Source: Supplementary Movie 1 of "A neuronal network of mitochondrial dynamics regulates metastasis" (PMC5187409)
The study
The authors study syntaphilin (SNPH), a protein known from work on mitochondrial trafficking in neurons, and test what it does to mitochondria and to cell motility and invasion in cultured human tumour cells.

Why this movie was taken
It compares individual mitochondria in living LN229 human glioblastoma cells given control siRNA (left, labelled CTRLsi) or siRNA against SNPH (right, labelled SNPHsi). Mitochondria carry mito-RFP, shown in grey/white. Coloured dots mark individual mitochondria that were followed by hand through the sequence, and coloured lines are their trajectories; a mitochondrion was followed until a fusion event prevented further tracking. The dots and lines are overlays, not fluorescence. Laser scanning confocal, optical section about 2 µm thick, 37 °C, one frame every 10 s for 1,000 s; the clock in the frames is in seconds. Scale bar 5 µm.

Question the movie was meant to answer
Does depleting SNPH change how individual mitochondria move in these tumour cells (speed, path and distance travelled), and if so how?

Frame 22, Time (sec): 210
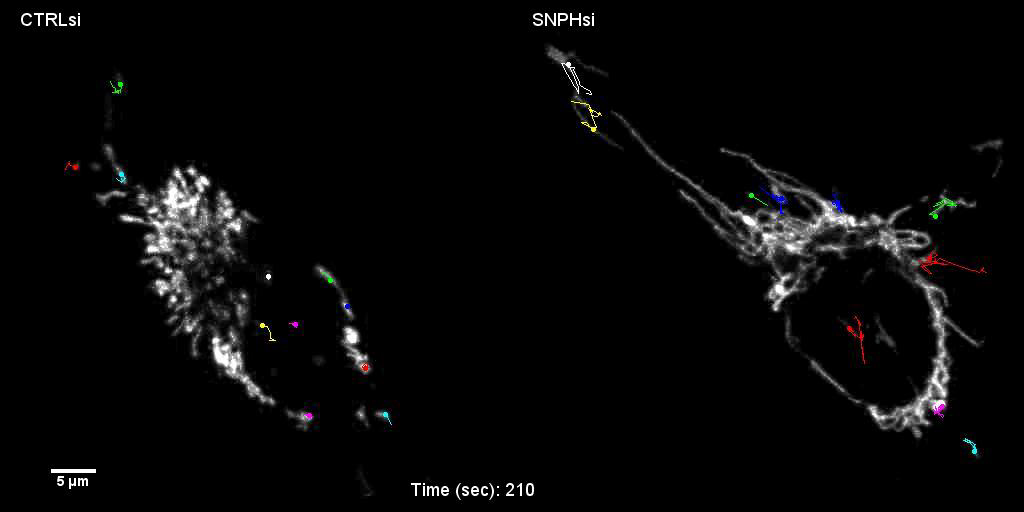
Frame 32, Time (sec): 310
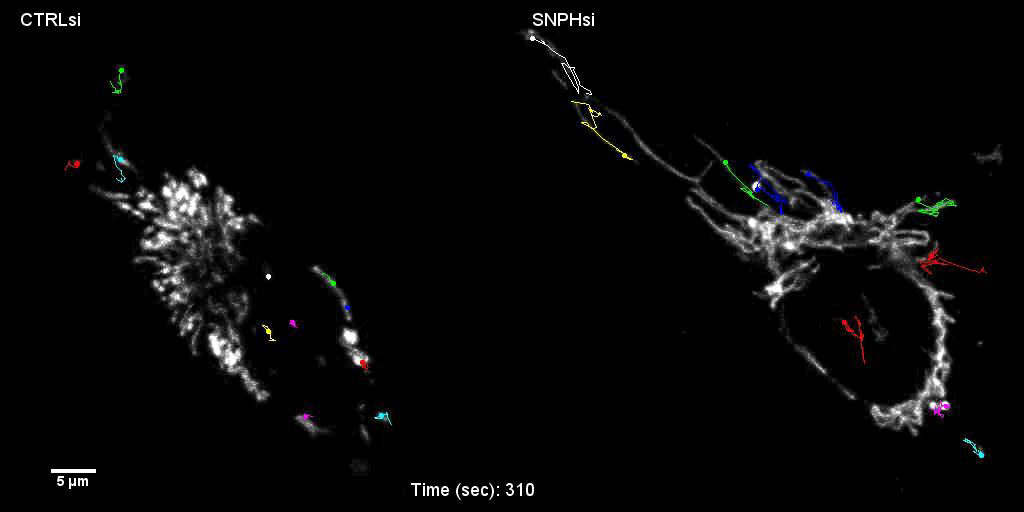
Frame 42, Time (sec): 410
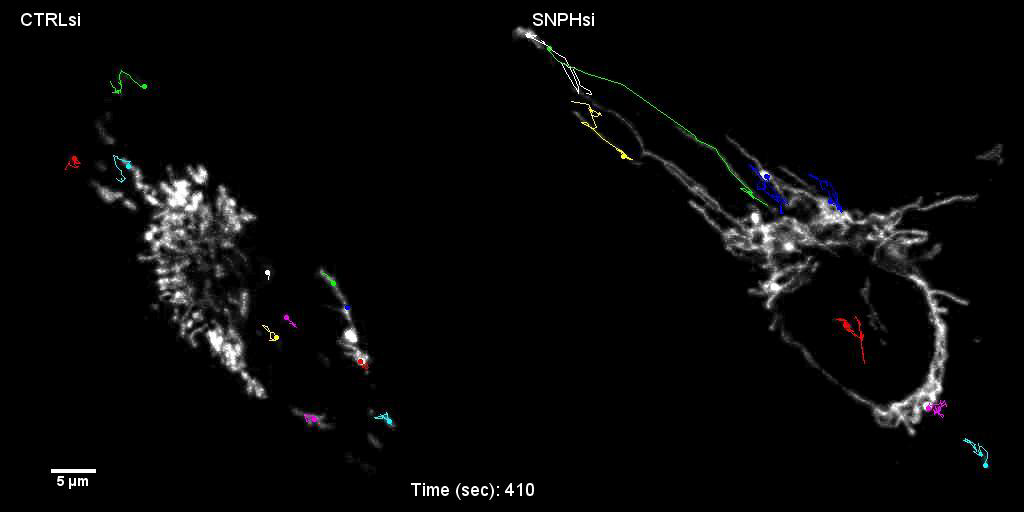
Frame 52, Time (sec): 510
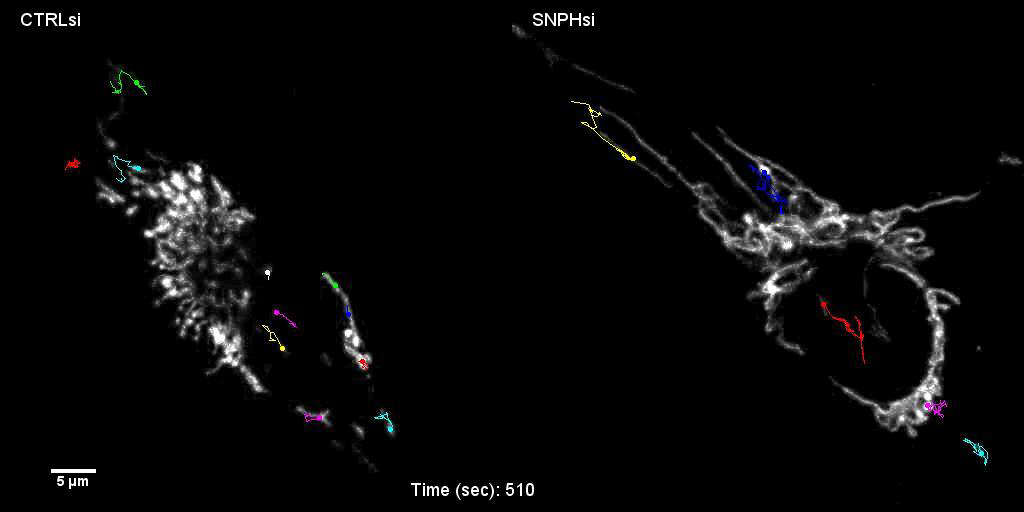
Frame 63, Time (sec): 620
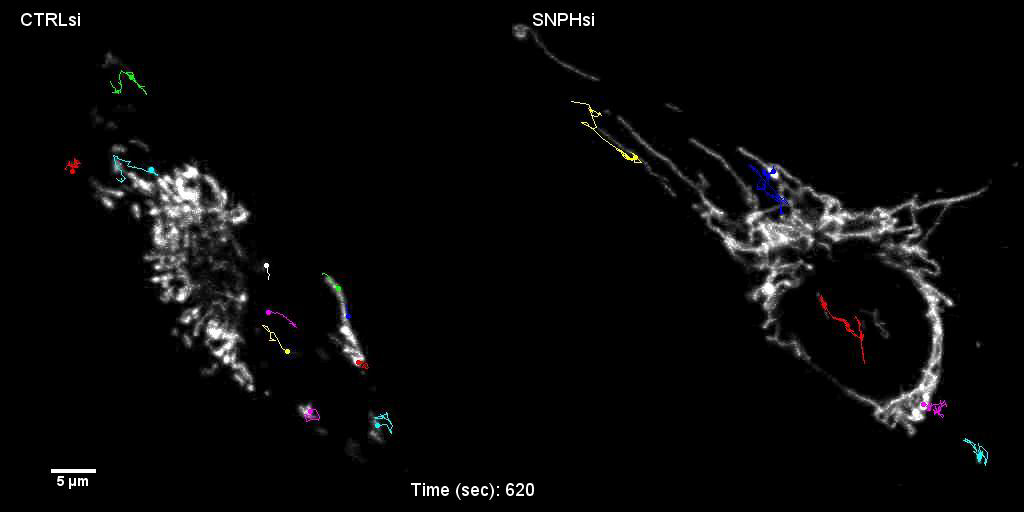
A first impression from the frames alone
A detached tubule piece arrives at the distal mitochondria and a tubule leaves the same place inward within about 30-80 s: possible touch-and-return traffic. Seen: a network tubule tip extends, detaches by about 370 s and reaches the distal mitochondrion by about 400 s. After its track ends by 430 s, a thin tubule draws out from that place toward the cell body, covering roughly 10 µm by 480 s, in the same corridor. Established: kinesin and dynein can both act on one mitochondrion, and brief fusion can exchange matrix content. Inference: contact at the far end may coincide with a change of motor direction, so the trip could exchange content rather than deliver a resident mitochondrion. This differs from the simple idea that losing an anchor sends mitochondria outward to stay. The returning tubule may instead belong to the distal mitochondrion.

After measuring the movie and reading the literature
Mitochondrial piece arrives; later tubule goes partway back
In one SNPH-depleted tumour cell a small piece of mitochondrion breaks off the central network and reaches a distant mitochondrial cluster, and 40-50 s later a longer tubule stretches back toward the nucleus, but it turns round before reaching the network and stays at the far end.

Cause and content exchange cannot be tested here: one label, one optical section, 10 s steps, one cell and two large arrivals. What can be tested is the order of events and whether the tubule returns.

The order is real. In the SNPH-depleted cell a network tubule tip moves outward at about 0.3 um/s, is free by 370 s and meets the distal cluster by 390-400 s. From 440 s a thin tubule grows inward on the same path, to 17.3 um from the distal end at 480 s. The authors' second movie shows the same cell without track lines and the same sequence; it excludes an overlay effect but is not a second case.

The touch-and-return reading is not supported. In the one sequence, the tubule does not return: its tip reverses after 490 s, falls back to 9.6 um by 540 s and rejoins the cluster; a gap to the network remains at 1,000 s. The arriving piece is about 4 um, the tubule 7-9 um when fully out, with no lower signal per um than the outgoing tip at 360 s, so stretching alone is a poor account. The distal cluster loses signal while the corridor gains it, compatible with distal material being drawn out, but masking, a neighbouring strand and the panel edge make this weak. An earlier piece of 5-6 um arrived at 210-230 s and the same corridor then stayed empty until about 340 s. So a same-corridor response followed 1 of 2 large arrivals.

Several results cut the other way. Within about 20 s of that earlier arrival, a mitochondrion on another distal strand moved inward about 5 um; counted loosely, inward movement followed 2 of 2 arrivals. Arrival gave no clear rise in distal signal. The second inward extension, at 620-640 s, may partly be a third small piece joining the tubule. Software fission marks near the neck are uninformative, since 54% of random one-minute windows contain one.

The likeliest account (65%) is ordinary two-way pulling, breaking and joining. The source paper reports faster, longer movement and more fusion and fission, ends tracks at fusion, and does not plot direction. Tubules that extend, retract and join peripheral mitochondria are known, as is fusion followed within a minute by fission. Only this order of events in one depleted cell is left, and it does not establish a new kind of behaviour. Photoactivated matrix, volume imaging and many scored contacts would be needed.

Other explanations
(1) The piece fuses and the fused organelle is later partly pulled inward by chance, giving mixed content: about 18%; not separable with one colour. The software marks a fission near the neck at its clock 460 s, but 12 of 100 frames have fission marks in that box and 54% of random six-frame windows contain one, so weak. (2) Touch-and-return with contact-triggered reversal: about 10%. For: order, path, delay, and the loose 2 of 2 count. Against: length mismatch, no return to the network, same-corridor response in only 1 of 2 arrivals. (3) Separate mitochondrion entering the 2 um section: about 5%. Against: the tip advances progressively from the distal end; not excluded without volume imaging. (4) Other, including material beyond the panel edge, which cuts the distal cluster from about frame 36: about 2%. Overlay artefact is excluded: visible in movie 2 without tracks.

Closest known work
Nearest opened: PMC7478960: KIF5B-driven thin mitochondrial tubules rapidly extend, retract, and fuse to build the peripheral network, handing nucleoids to other mitochondria. Same: pulled tubules, retraction, peripheral joining. Differs: no SNPH depletion, and no inward tubule from a distal cluster in the passages read. PMC3359327 (opened): fusion followed by fission ('kiss and run') in HeLa and MEF cells, e.g. fused at 15 s, split at 60 s; same time scale, no long-range traffic. PMC9626967 (opened): review, transient fusion is nearly half of fusion events and exchanges matrix; cites Liu et al. 2009 (PMC2771091, not opened), whose title links kiss-and-run to motility. PMC8319186 and PMC10011603 (not opened, abstracts): TRAK adaptors link kinesin and dynein. Source PMC5187409 (opened). Left as new: only the particular order of events in one SNPH-depleted cell.

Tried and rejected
Automatic fusion-mark detection in movie 2 returned zero although magenta marks are visible: failed its positive control, not used. Arriving-piece length beside the track line was contaminated by overlay halos; movie 2 used instead. Registration with equal x and y scale failed; unequal scale worked. Tip readings at 470 s (11.8 um) and 920-990 s (about 12 um) reflect gaps or a detached piece. Not run: comparison of inward extensions with chance (only 2 arrivals), control-cell traffic, and the other 29 cells of movie 2. Photoactivation, two-colour and volume tests cannot be run on these files.

